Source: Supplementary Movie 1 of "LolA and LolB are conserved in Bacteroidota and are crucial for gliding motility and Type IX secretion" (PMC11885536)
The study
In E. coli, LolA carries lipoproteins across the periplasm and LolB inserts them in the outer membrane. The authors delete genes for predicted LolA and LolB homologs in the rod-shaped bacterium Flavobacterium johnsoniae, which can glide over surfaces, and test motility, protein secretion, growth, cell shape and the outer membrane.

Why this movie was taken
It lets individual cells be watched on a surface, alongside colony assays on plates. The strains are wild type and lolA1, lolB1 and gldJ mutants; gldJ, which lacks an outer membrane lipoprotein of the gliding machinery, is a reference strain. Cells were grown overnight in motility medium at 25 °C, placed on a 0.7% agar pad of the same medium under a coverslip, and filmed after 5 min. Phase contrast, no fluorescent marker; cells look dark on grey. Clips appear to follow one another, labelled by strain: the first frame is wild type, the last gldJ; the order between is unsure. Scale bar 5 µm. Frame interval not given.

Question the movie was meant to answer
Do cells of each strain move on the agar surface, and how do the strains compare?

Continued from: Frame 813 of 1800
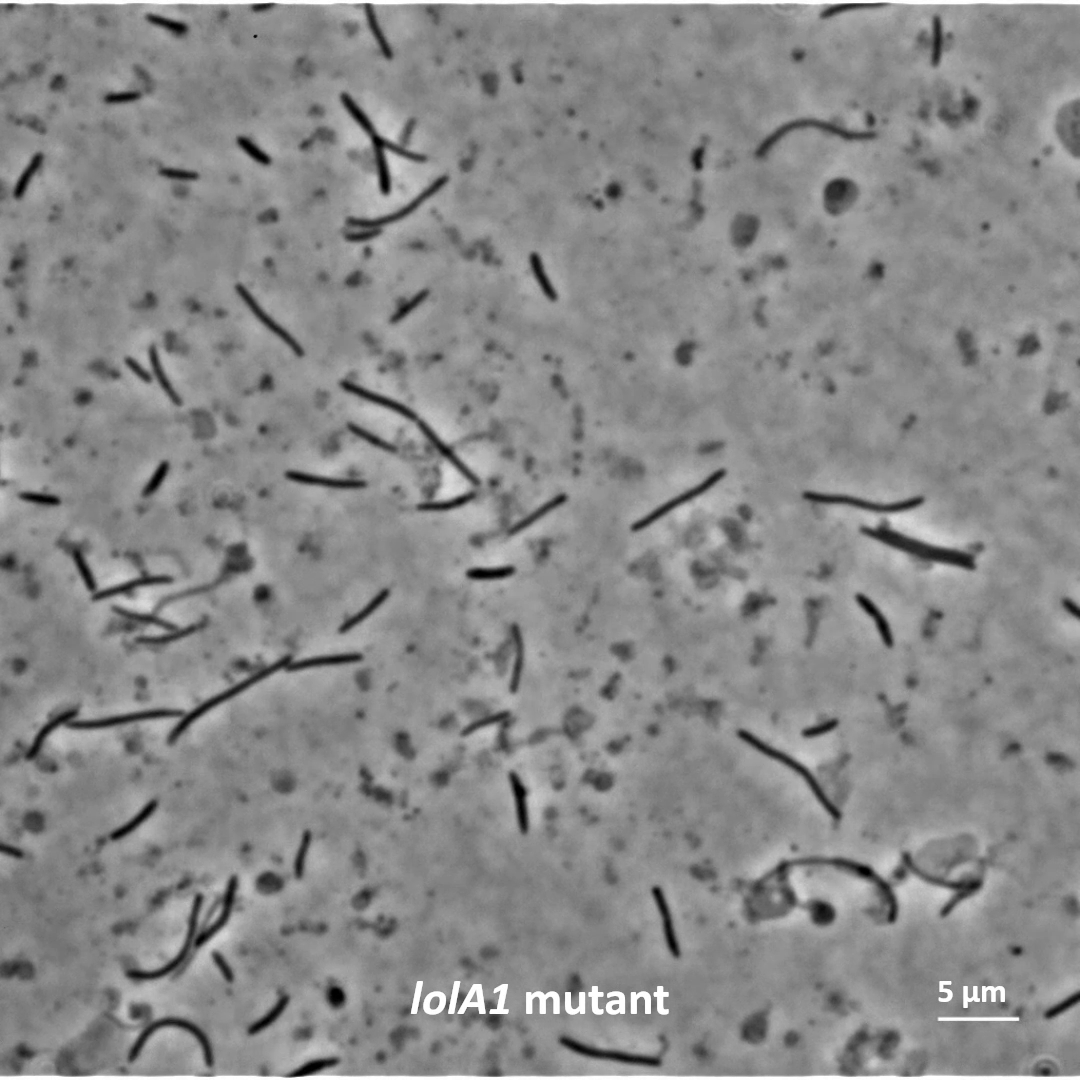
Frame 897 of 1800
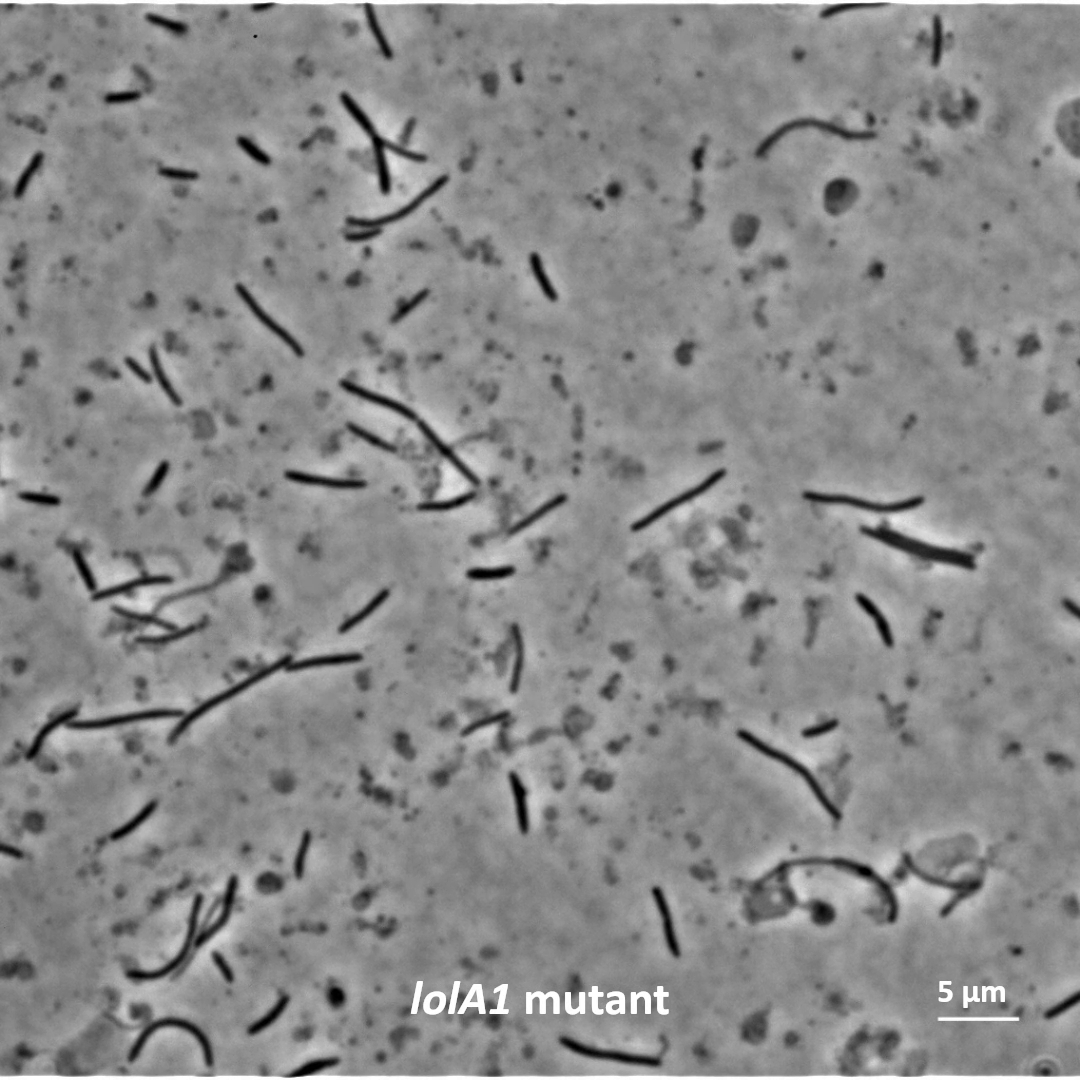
The lolA1 cells have still not moved: over these 84 frames isolated rods, crossed cells and the end-to-end row all keep their positions, angles and bends, and no cell shuttles or pivots. The mutant has now been watched for about as many frames as wild type, so if both clips share a frame interval the comparison is fair, and gliding on agar is lost in every lolA1 cell I can follow, not just reduced or limited to a subgroup. Some wild-type cells also stayed put, so it is the lack of any runner that separates the strains.

The rounded bodies and bulb-ended filament also persist without visible swelling, shedding or collapse. Ongoing lysis is therefore not what keeps the intact rods still, although a less obvious envelope or energy defect could. A shortage of gliding lipoproteins at the outer membrane remains the likely cause, but it is not shown here.

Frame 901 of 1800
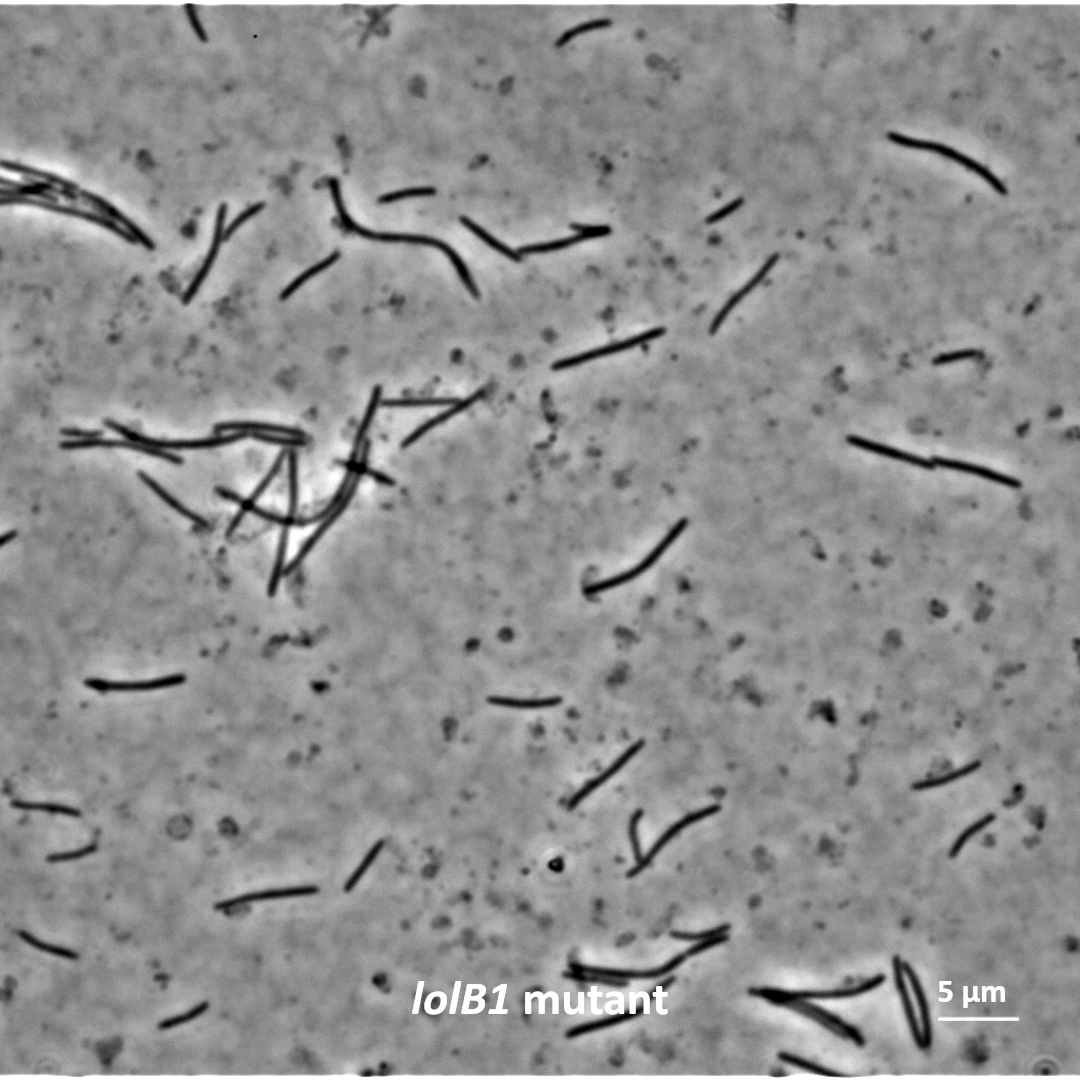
The subject is now a separate lolB1 population, so the differences from the last frame are between strains. Without LolB1, most cells are still intact, flexible rods of about 2.5 to 8 µm. One sinuous form of about 13 µm is probably two or more cells joined or overlapping; one of its ends tapers and fades, probably because it tilts out of the focal plane. Small pale specks are about as plentiful as with lolA1 and several times more plentiful than in wild type, but the largest swollen bodies and the bulb-ended filament seen with lolA1 are absent. Shed or lysed material is therefore probably present here too, with less gross swelling, although one field of each strain cannot establish that.

Many cells lie in bundles, end-to-end pairs and one crossed tangle. These could reflect sticky surfaces, incomplete separation or how the culture settled, and do not show gliding.

If LolB1 only inserts the gliding lipoproteins that LolA1 brings, its loss should stall cells too. If another LolB substitutes, or LolA1 can insert cargo itself, as proposed for LolA in some bacteria that lack LolB, some should glide. Movement cannot be judged at the opening of this clip.

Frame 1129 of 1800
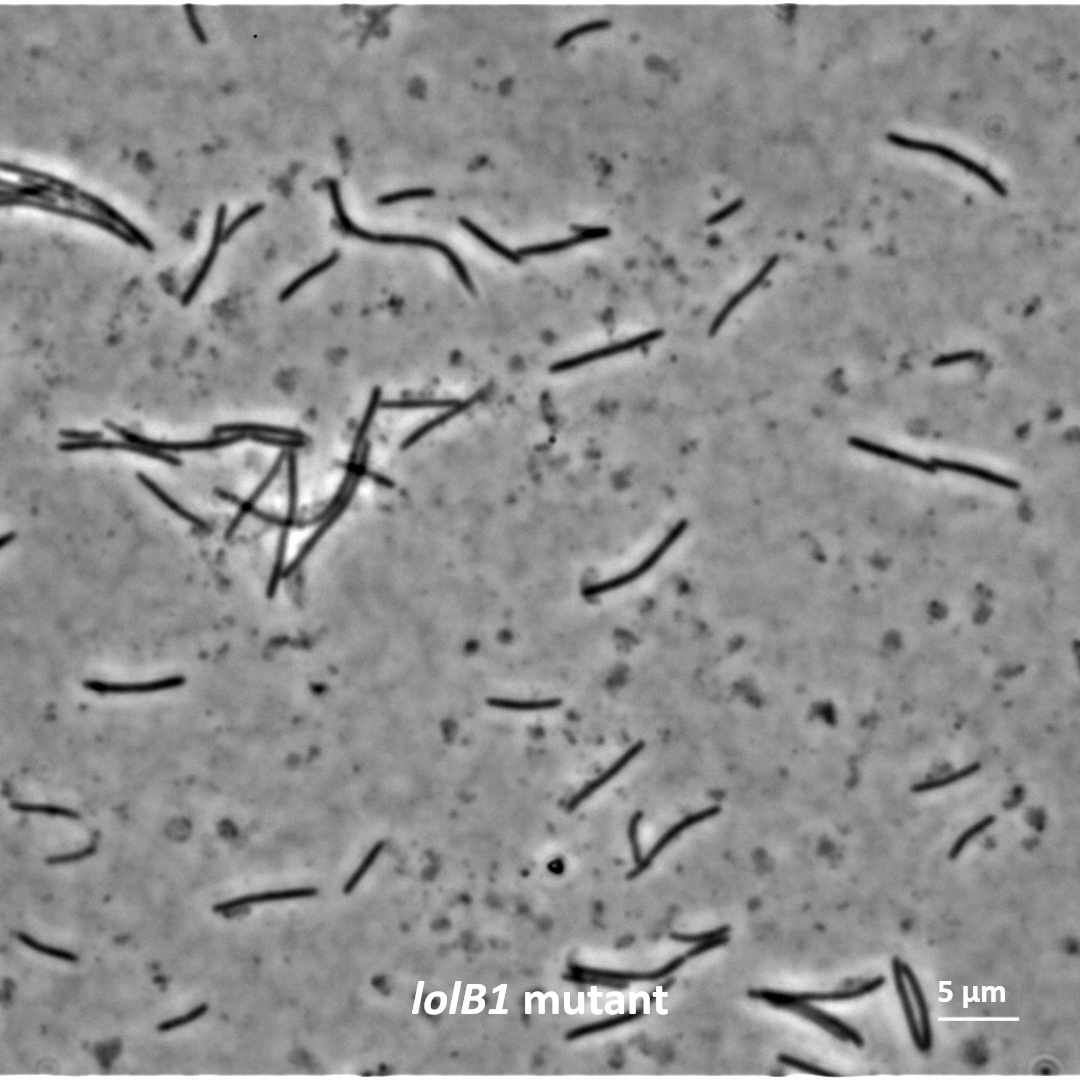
The lolB1 cells are not gliding either. Over 228 frames, about as long as the stretch in which a wild-type cell ran some 15 µm, the isolated rods, end-to-end pairs and sinuous form keep their places, angles and bends, with no shuttling or pivoting. The tangle and bundles also hold their arrangement, whereas touching wild-type cells slid apart. Clumping may therefore persist partly because these cells cannot pull themselves free, but it cannot explain the stillness of the lone rods.

This fits LolB1 and LolA1 acting on the same route, with gliding lipoproteins failing to reach or insert in the outer membrane. Neither another LolB nor insertion by LolA1 alone restores movement here. These cells look mostly intact, with no visible lysis, so gross envelope damage like that seen in the lolA1 field is not needed to stop gliding. Subtler envelope or energy defects remain possible, as does slow movement that would show only later.

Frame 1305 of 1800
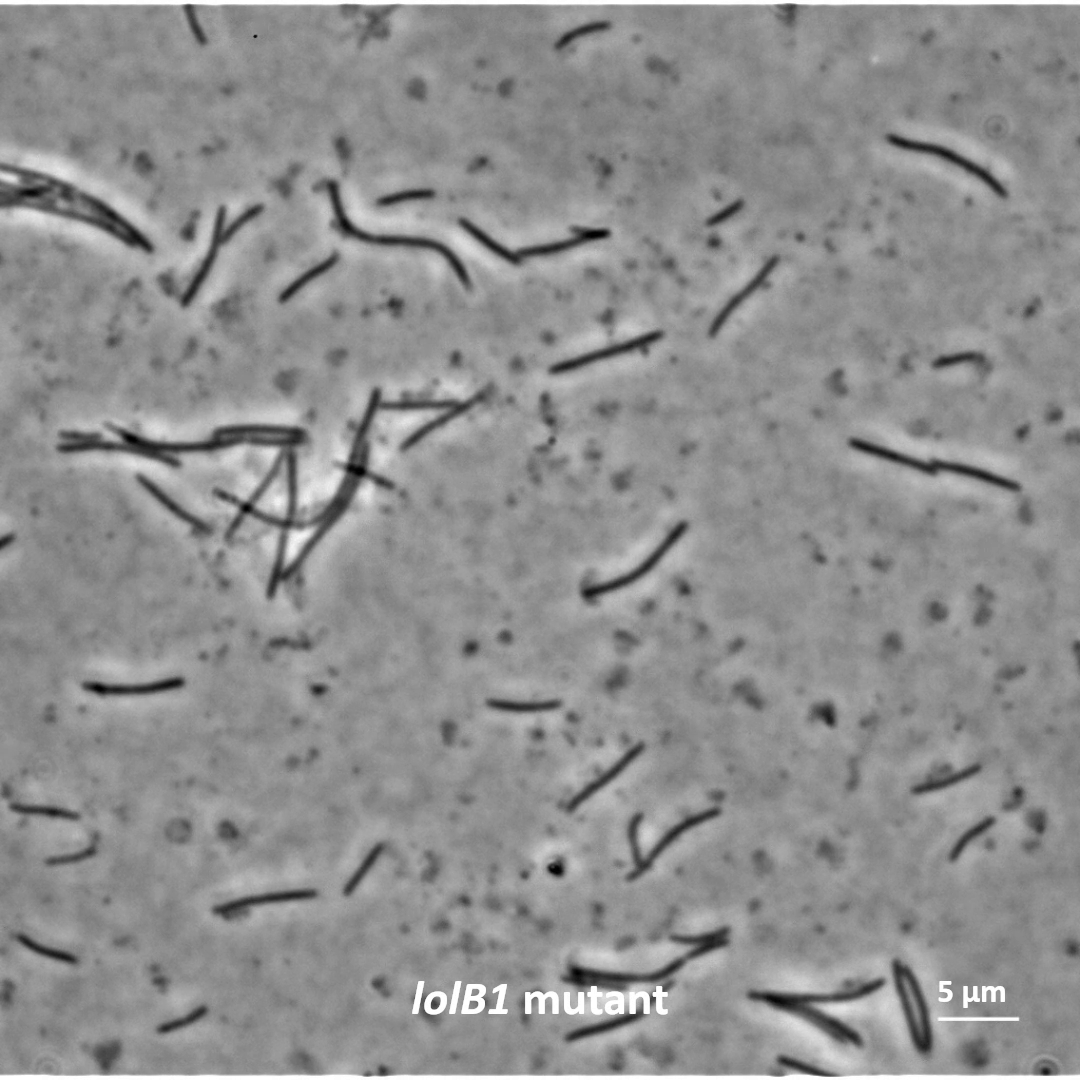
The lolB1 cells still do not glide, so the slow movement I left open after the last note is now less likely. Over another 176 frames, isolated rods, end-to-end pairs and the crossed tangle keep their places and angles, with no runs or back-and-forth shuttling. This clip is now nearly as long as the wild-type one, and if both share a frame interval, no lolB1 cell I can follow behaves like a wild-type runner.

The only shape change is very small: two rods lying side by side at the edge of the tangle straighten together by about 0.2 µm, late in this stretch. Neither advances along its axis, so this is probably passive relaxation of flexible bodies against each other or the pad, although a weak residual pull cannot be excluded. The tapered end of the sinuous form appears to shorten, but the whole field is slowly losing focus, so a tilted tip fading from view explains it without movement. The cells also stay intact, so progressive lysis does not explain their stillness.

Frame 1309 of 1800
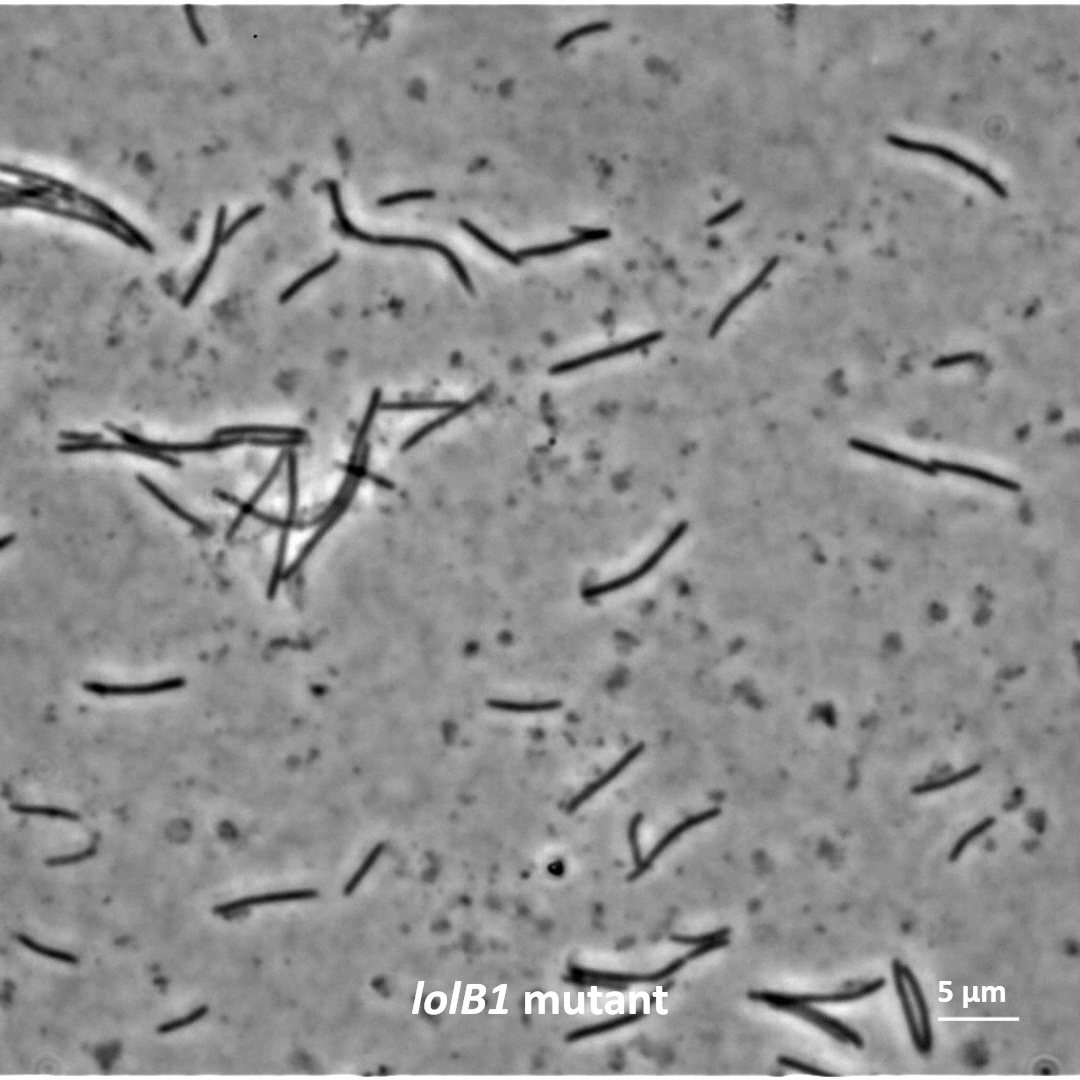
The lolB1 cells remain non-gliding: over these four frames, which bring only one new image, the lone rods, end-to-end pairs, bundles and tangle keep their places, angles and bends. So short a stretch adds little by itself, since wild-type cells also pause.

The sinuous form looks like an exception, because its tapered end now reaches about 0.3 µm further. The whole field sharpens in the same step, however, so this is a tilted tip coming back into focus rather than a cell that moved; its opposite end and middle bends stay put. Propulsion by SprB should instead carry the whole body along its axis or swing it about an anchored point, and neither happens. The cells also stay intact, so nothing here changes the view that the gliding machinery is missing or not driven.

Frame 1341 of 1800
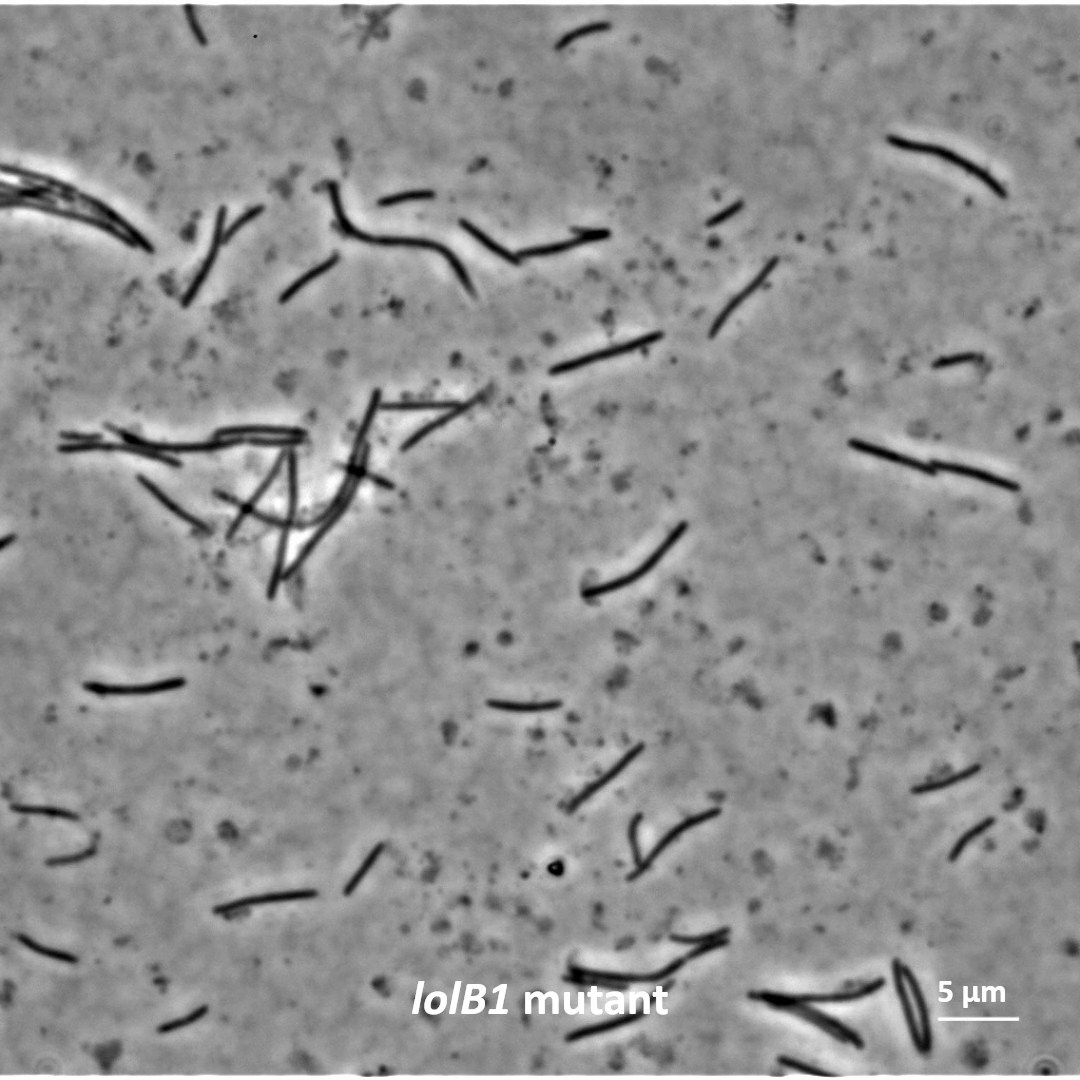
The lolB1 cells still do not glide: over these 32 frames the lone rods, end-to-end pairs, bundles and crossed tangle hold their places, angles and bends, with no cell running, shuttling or pivoting. This clip has now lasted about as long as the wild-type one, so if they share a frame interval, wild type had no more time to show its runners than lolB1 did.

The tapered end of the sinuous form looks slightly longer as the focus continues to recover, but it reaches no further than it did earlier in the clip at the same sharpness. Its body stays put as well, so there is no sign of a weak motor pulling on that end. The two straightened rods at the edge of the tangle keep their new shape without sliding.

Without LolB1, then, gliding looks lost rather than slowed, as with lolA1. The cells remain intact, but whether they lack lipoproteins such as GldJ, surface SprB or motor drive cannot be seen here.

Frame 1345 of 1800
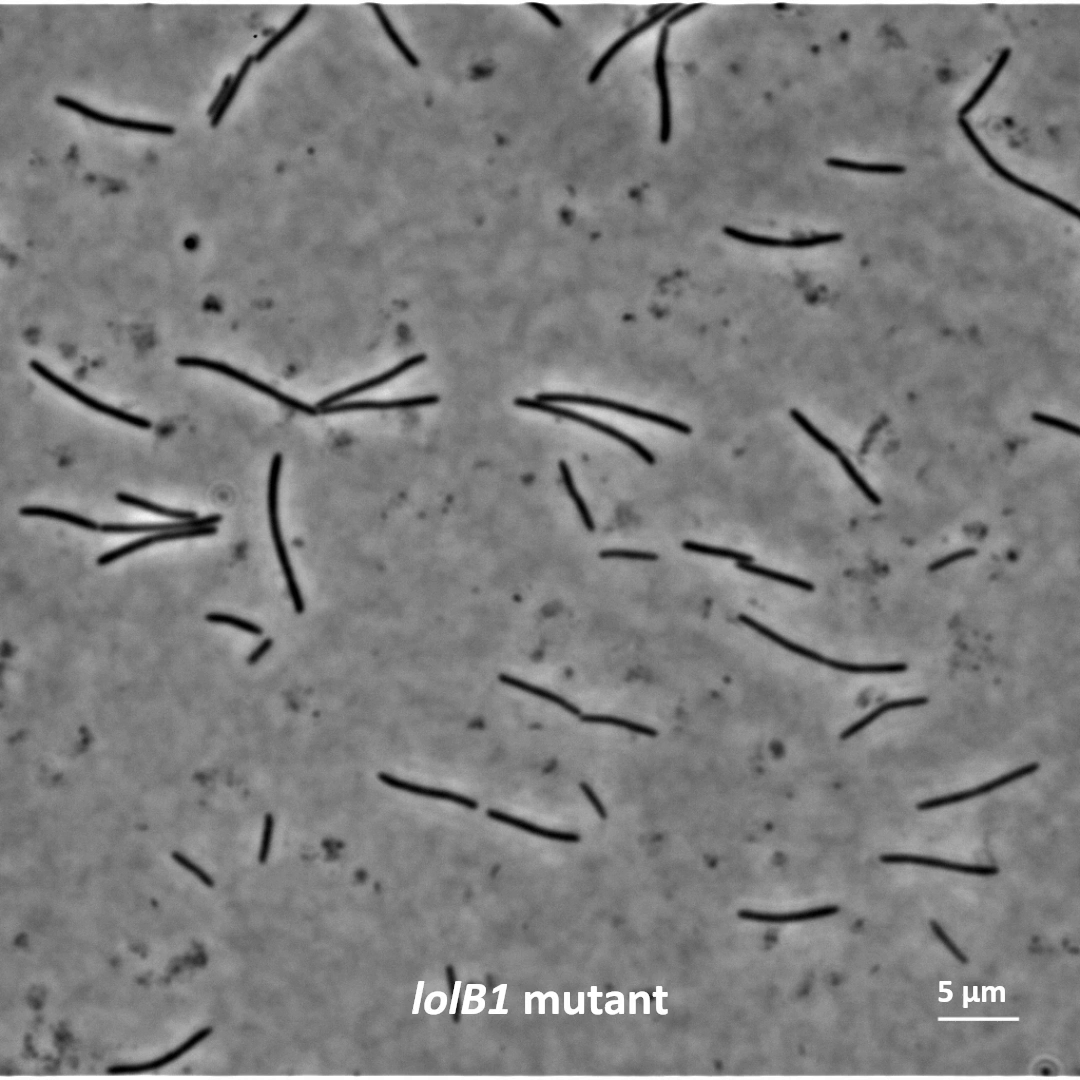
A separate population has now replaced the lolB1 cells, so nothing here is a change in the earlier bundles or tangle. The field is still labelled lolB1, but the switch falls where the earlier strain changes would predict, and the movie ends with gldJ. These are therefore probably gldJ cells under a lingering label, although a second lolB1 field is possible.

The cells are intact, evenly dark and gently curved, mostly about 3 to 10 µm long, with a few shorter ones. Swollen bodies and large bundles are absent, so these envelopes look sound at this resolution. Many rods sit end to end or fan out from a shared contact, probably as daughters that have not moved apart since division, though settling could also place them this way.

If this is gldJ, loss of one gliding lipoprotein should, from other work, block gliding without general lipoprotein failure. Movement cannot yet be judged.

